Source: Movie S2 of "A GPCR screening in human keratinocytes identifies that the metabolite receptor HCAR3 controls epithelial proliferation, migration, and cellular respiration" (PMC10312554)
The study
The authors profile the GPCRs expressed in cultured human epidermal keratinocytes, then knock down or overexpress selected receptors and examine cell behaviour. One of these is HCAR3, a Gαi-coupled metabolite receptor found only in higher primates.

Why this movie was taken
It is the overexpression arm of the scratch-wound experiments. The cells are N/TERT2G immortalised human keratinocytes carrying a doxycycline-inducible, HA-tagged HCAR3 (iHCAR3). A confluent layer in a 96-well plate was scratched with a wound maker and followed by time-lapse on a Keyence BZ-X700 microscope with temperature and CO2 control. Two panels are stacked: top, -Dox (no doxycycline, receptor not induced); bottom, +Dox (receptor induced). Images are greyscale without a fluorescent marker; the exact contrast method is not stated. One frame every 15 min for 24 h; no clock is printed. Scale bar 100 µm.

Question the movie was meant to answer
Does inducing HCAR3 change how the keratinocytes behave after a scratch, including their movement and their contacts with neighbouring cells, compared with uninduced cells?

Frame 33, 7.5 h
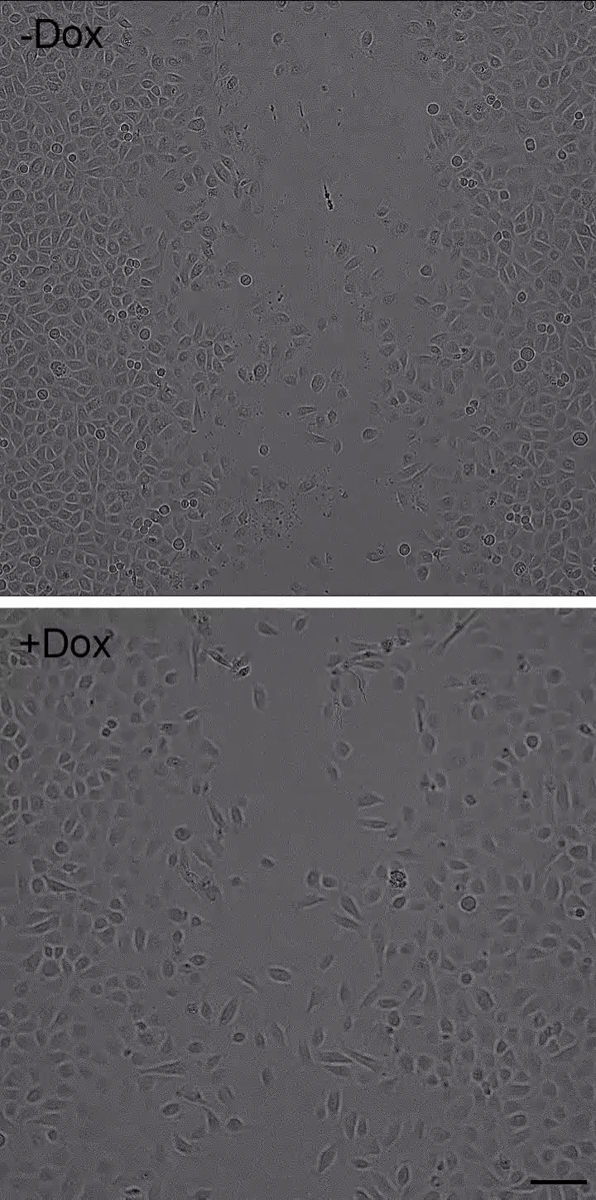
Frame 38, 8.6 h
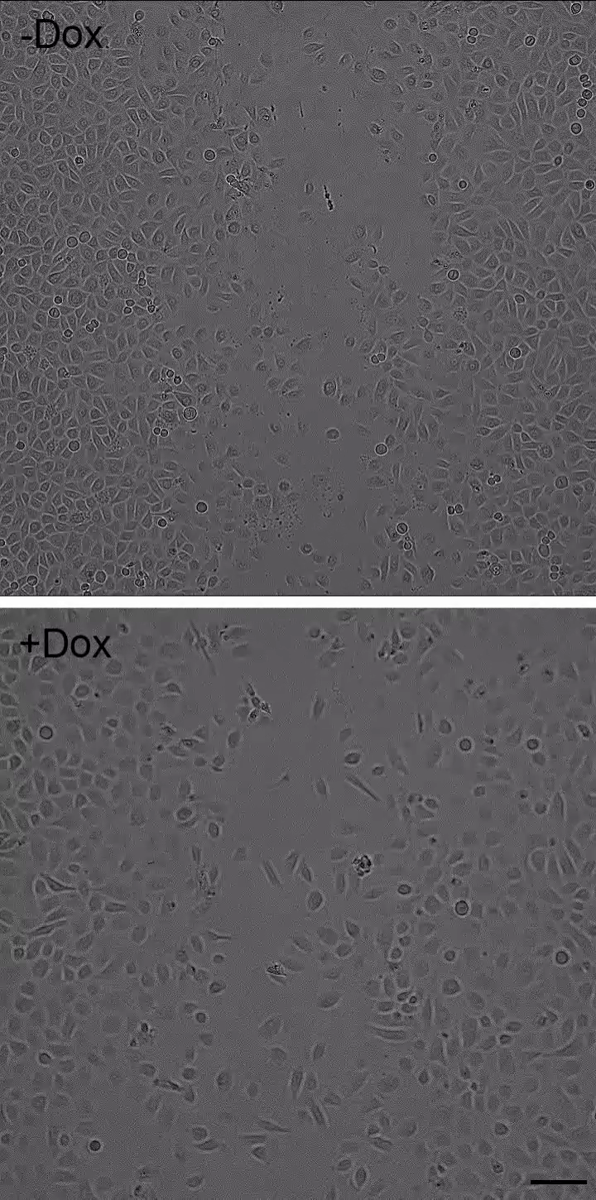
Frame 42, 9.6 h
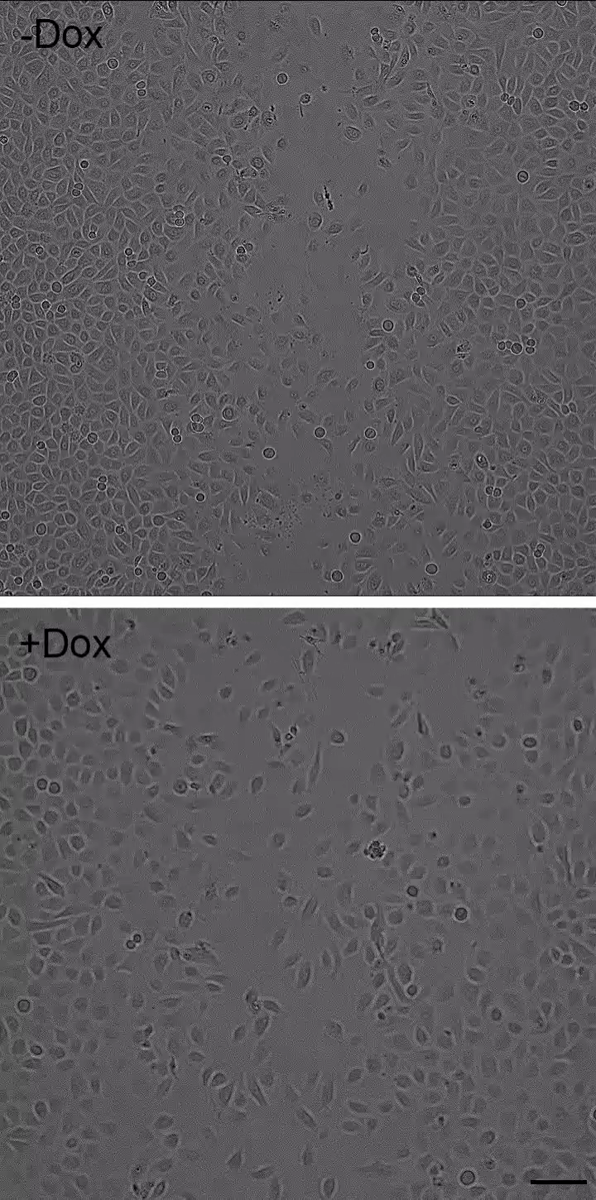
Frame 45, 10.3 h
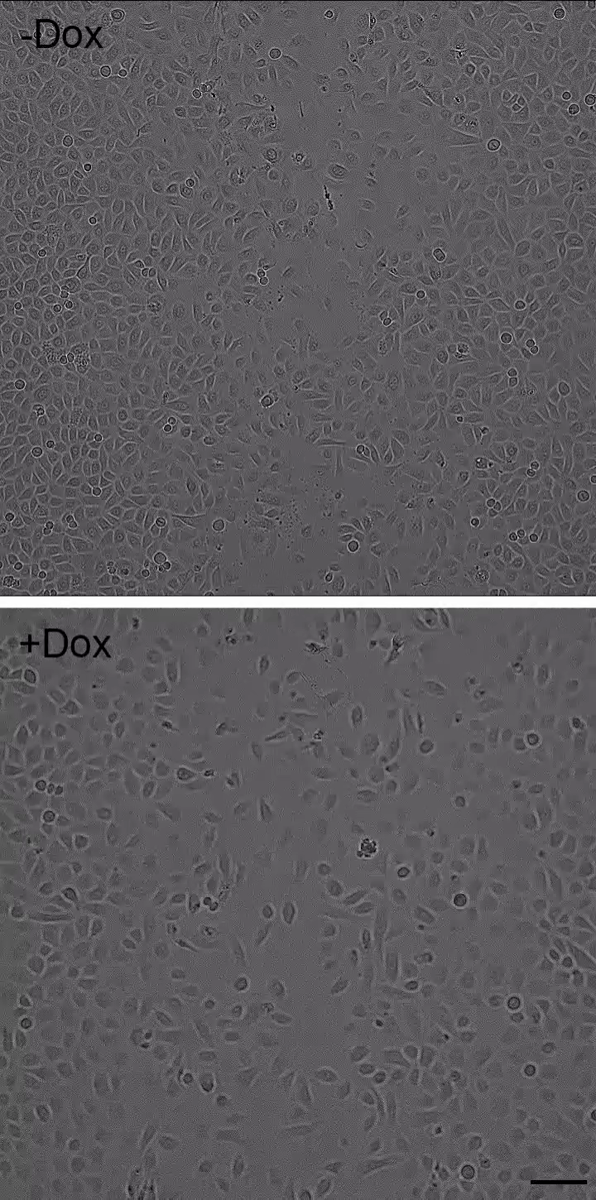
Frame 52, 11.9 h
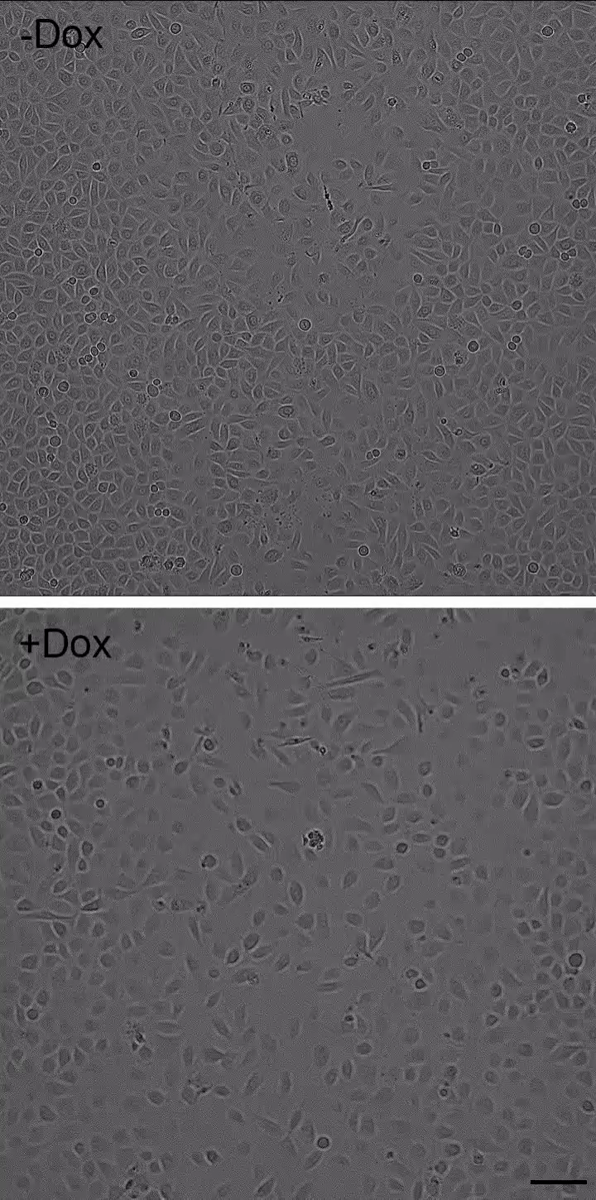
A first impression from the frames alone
Rounded induced keratinocytes seem to bleb briefly and then become smooth again. Seen: the long-rounded cell is a smooth sphere at 8.6 h. At 8.9 h a granular, rosette-like profile occupies its position, and a smooth sphere is there again at 9.6 and 10.3 h. A second cell repeats this nearby: smooth at 11.0 h, rosette at 11.7 h, smooth at 11.9 and 12.1 h. The notes followed the first cell without reporting this. Established: blebs form when cortical actomyosin pressure detaches membrane from cortex; they occur at mitotic exit and during apoptosis, and apoptotic blebbing is usually not followed by smoothing. Inference: these could be episodes of cortical contraction in arrested or slipping mitotic cells, or recovery from a near-death state. The first cell later flattens as one cell, which fits an aborted exit. A floating fragment passing over each cell, or a focus change, is not excluded.

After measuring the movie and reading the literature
Round skin cells bleb, then stay single
Two rounded skin cells in the induced panel turned bubbly for one 15-minute frame and were then a single, slightly smaller smooth ball, which fits a division that failed rather than recovery from near-death, and a similar event appears in a control panel of another movie.

What cannot be tested comes first: the movie has no DNA, membrane or caspase marker, so mitosis, failed cytokinesis and nuclear number are inferred from shape.

What is seen is clear. Both +Dox cells named by the first reader lose their smooth outline for one frame, become a lobed, blebbed body in the same place, and are one smooth sphere 15 minutes later (2 of 2). No key frame is duplicated, neighbours stay sharp, and no separate fragment is seen arriving or leaving.

Size gives the best test between one cell and two. The sphere after blebbing has about 0.9 of the earlier radius in both cells. Ordinary daughters in the same panel have a median of 0.755, though one reading reaches 0.86. Two other large +Dox cells that became lobed gave profiles at about 0.72 and 0.68. So cells 1 and 2 look undivided, minus the volume a cell loses on leaving mitosis (inference).

Their histories differ. Cell 1 was round about 7.5 h before blebbing, which fits slippage or exit without cytokinesis. Cell 2 was round for about as long as dividing neighbours, which fits cytokinesis that began and regressed. The first reader's aborted-exit idea is thus supported as an inference; recovery from near-death is not favoured but not excluded. The main rival is a hidden or unequal sister: weak for cell 1, whose flat neighbour was present beforehand, stronger for crowded cell 2.

I had proposed that failure is concentrated in oversized cells. A wider search went against this. Of 14 large sharp spheres across +Dox, siCtrl and siHCAR3, judged by eye, 9 gave two cells, 1 gave a daughter-sized sphere, 1 spread without visible division and 3 show this event, one of them uncertain. The size link and any tetraploid origin are withdrawn.

Nothing ties the event to HCAR3. A similar sequence, ratio 0.90, occurs in siCtrl, with a second daughter not excluded. No clear case was found in siHCAR3 or -Dox, but detection in -Dox was poor.

The paper's text as read, Figures 3 and 4, and supplementary Figures S3 and S4 do not mention it. The sequence is known: PMC4444126 reports blebbing at metaphase exit and furrow regression into one binucleate HeLa cell, with blebbing also in sham cells. What remains is a cleanly seen example in another cell type. H2B plus a membrane marker at one-minute intervals would settle it.

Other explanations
1. A hidden or unequal second daughter: about 18%. For: possible extra small neighbour in cell 2 and the siCtrl event; a third +Dox cell (86,1136) does give a single sharp sphere after lobing, and at 0.72 it is daughter-sized, showing that a sister can be hard to see. Against: ratio 0.9 in cells 1 and 2; cell 1's only adjacent flat cell was already there at frames 37-39.
2. Reversible near-death blebbing: about 6%. Shape alone allows it; no caspase reporter. Against: one burst at the point where neighbours divide, then spreading.
3. Debris or another cell crossing: about 4%. Against: the lobed profile replaces the sphere, with no fragment seen arriving or leaving, and the radius steps down.
4. Focus or compression: under 2%; neighbours stay sharp and no key frame is a duplicate.
5. Caused by HCAR3 induction: untested; 2 +Dox events against 1 siCtrl event gives no rate.

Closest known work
Nearest: PMC4444126 (passages read). HeLa in alternating electric fields bleb at the time of metaphase exit; some furrows regress and coalesce into one binucleate cell; sham cells bleb at lower rates and resolve faster. Same: bleb at mitotic exit, then one cell. Differs: HeLa, field, DNA label. Left as new: only the setting (N/TERT2G keratinocytes in a scratch assay, no antimitotic) and the 0.9 radius step.
PMC3208627 (passages read): drug-made binucleate N/TERT-1 keratinocytes re-enter mitosis, 12% multipolar, 47% with p53DD. Same: keratinocyte line type and live imaging. Differs: no bleb-and-resmooth in the passages read.
PMC3004957 (passages read): human epidermal keratinocytes proposed to become polyploid by mitotic slippage. Differs: markers and DNA content rather than live shape.
PMC7370216 and PMC4891019: listings only, not opened.

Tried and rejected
Size predicts failure: rejected. The first comparison used 21 dividing cells picked from tracks of at least 3 frames and missed large ones; the wider search found large cells dividing in +Dox, siCtrl and siHCAR3.
Sphere-gap-sphere search as a rate: rejected, since most hits were ordinary divisions with a re-detected daughter.
Tracks 7 and 17: one-frame gaps without blebs. Track 53: granular at frames 80-81, then a sphere beside a second profile; could be division or death, not counted. +Dox frame 100, left edge: lobed, cut by the field edge, several profiles follow. Cell at (86,1136): lobed at 37, then a 5.0 px sphere; daughter-sized, not counted.
Failed fits discarded: cell 1 at frame 30 (2.45 px; later about 7.2-7.5) and the (86,1136) cell at frame 38 (2.84 px). The first detector run gave no output and was rerun.

